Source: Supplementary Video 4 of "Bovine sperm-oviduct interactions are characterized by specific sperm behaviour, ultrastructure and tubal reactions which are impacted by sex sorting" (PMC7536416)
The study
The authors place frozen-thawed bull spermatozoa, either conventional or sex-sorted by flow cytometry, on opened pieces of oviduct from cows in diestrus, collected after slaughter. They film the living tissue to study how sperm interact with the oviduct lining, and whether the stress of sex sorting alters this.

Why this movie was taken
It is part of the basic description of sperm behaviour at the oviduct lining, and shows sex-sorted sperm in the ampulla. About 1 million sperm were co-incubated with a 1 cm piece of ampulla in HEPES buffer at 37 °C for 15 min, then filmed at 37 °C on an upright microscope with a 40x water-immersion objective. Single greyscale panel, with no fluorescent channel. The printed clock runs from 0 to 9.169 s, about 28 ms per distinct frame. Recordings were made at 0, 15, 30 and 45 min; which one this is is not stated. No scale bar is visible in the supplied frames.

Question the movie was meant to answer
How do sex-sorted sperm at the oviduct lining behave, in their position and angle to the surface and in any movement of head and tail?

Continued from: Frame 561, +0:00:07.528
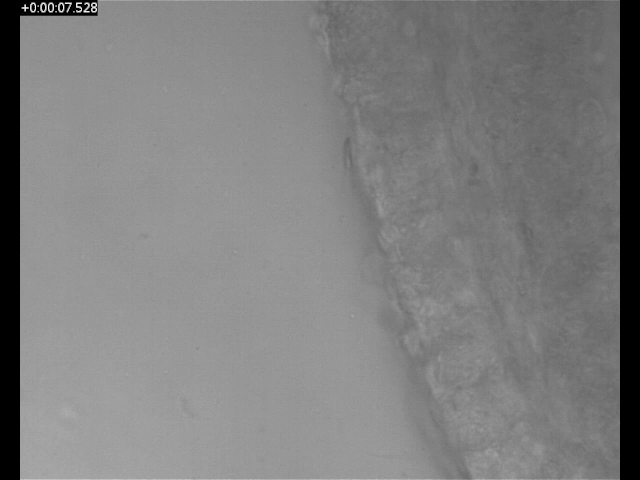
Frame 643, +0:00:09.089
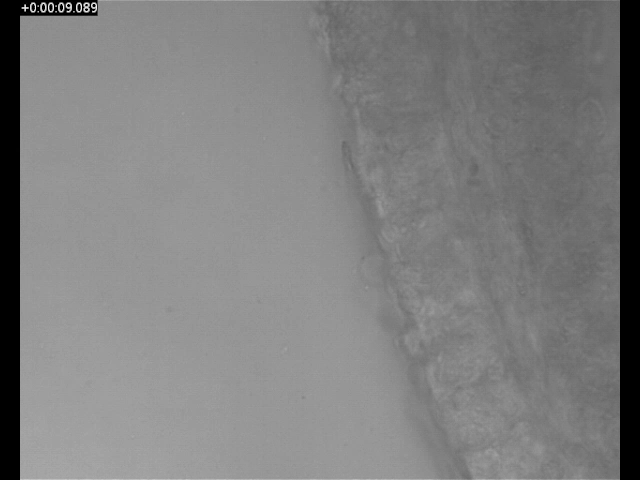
The sperm remains held at the same apical site and keeps rolling. Its tail leaves the upstream end and extends along the epithelium at 7.558–7.589, 7.908, 8.609 and 8.909 s. Between these poses the head is compact, for example at 7.668 and 8.658 s, or an edge-on sliver, as at 8.849 s. The clock jumps by about half a second after 7.959 s, so poses on either side cannot be timed against each other. Head and tail keep the reversed orientation, facing with the drift. The front of the head now lies most of a head length downstream of where its tip was pinned in the first two seconds, while the middle of the head has moved little. The cell therefore either turned about the middle of its head or slid as it turned, and a single fixed contact at the very tip no longer explains the hold.

No release or hyperactivation shows. Bodies in the fluid drift downstream without resolved beating, consistent with passive carriage, and the second filament still sweeps at the upstream end of the fold, as at 7.938 and 8.689 s.

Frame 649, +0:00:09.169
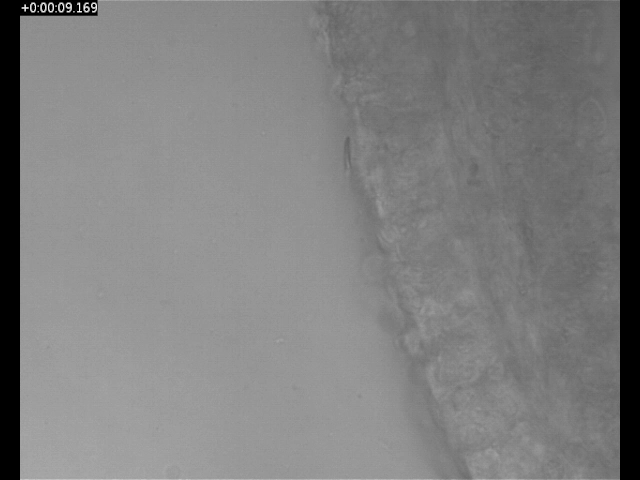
The sperm stays held at the same apical site and rocks once more, lifting its upstream, tail-bearing end slightly off the epithelium. The head lies nearly parallel to the surface at 9.089 s, shortens by 9.119 s and is a full dark sliver at 9.169 s. By then it has tilted about 10–15°, with its downstream, front end closer to the epithelium. Before the about-turn the wide swings lifted the downstream end, which then also bore the tail, so in both orientations the tail end moves most and the front lies against the surface. This fits a hold at the front half of the head, perhaps on several flexible cilia, but the bound part is not resolved.

Fluid particles keep drifting downstream past it, and the second filament at the upstream end of the fold is still bending at 9.149 s. The record therefore ends with one sorted sperm held almost parallel to the ampullary lining, reversed from its starting direction, still rolling and probably under flagellar drive, without release or clear hyperactivation. It cannot show whether sorting altered binding.

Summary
The ampullary folds carry ciliated and secretory cells; in other work, bovine sperm heads bind mainly to cilia, shown in isthmic spheroids (PMC10293210). Here one sorted sperm stayed at the same apical site from 0 to 9.169 s while its flagellum beat. At first its head faced upstream, tip against the epithelium, with the tail fanning downstream (0–2.4 s). It then tilted off the surface, to about 45° at 2.789 s, became foreshortened (about 3.2–4.1 s) and came down reversed: from about 4.44 s its tail leaves the upstream end and its head faces downstream, to the end. The head rolled throughout, its pose recurring about three times per second before and after the turn. A second filament, probably another sperm's tail, beat at the upstream edge of the visible fold throughout. A free filament passed through the fluid (1.069–1.529 s). Particles drifted steadily at about two to three head lengths per second. The sperm neither released nor showed clear hyperactivation.

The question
The movie answers partly. One sperm lay beside the lining, mostly near-parallel to it, tilting to about 45° (2.789 s). Its head rolled and rocked throughout. Its tail beat close to the epithelium, pointing downstream (0.258, 2.119 s) and later upstream (4.610, 6.219, 7.908 s), so the cell reversed while held. The front moved most of a head length as the middle of the head stayed nearly in place, so the bound region is not certain. In healthy bovine oviducts sperm were described as bound at a tangential angle (PMC6659645), which this posture resembles. One fully visible cell and one partly visible flagellum, without conventional sperm here, cannot describe sorted sperm generally or show effects of sorting.

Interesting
The hold survives an about-turn. An asymmetric beat could swing the cell round its contact, as in head-tethered human sperm (PMC5680276), or cilia could push it. I am sure of the reversal, unsure of cause and anchor. Labelling cilia and acrosome, with faster imaging in depth, would locate the contact; glycan competition would test molecular binding.

Rolling is steady. A flat head turning about three times per second shows its edge about six times, and faster rocking rides on this, probably from the flagellar beat. Confidence is good for the recurrence, moderate for the true rate, because about 37 images per second may disguise faster beating. High-speed tracking in many sorted and conventional sperm would test it.

The lining is active. Patches of the apical border fluctuate rhythmically at about 7–16 per second, differing from place to place and absent from the open fluid, probably ciliary beating, though these rates too could be disguised by sampling. Cilia may drive the drift, but convection could contribute. The sperm ends facing with this drift, so flow alone does not set its direction. Blocking ciliary beating, then imposing controlled and reversed flow, would separate these.

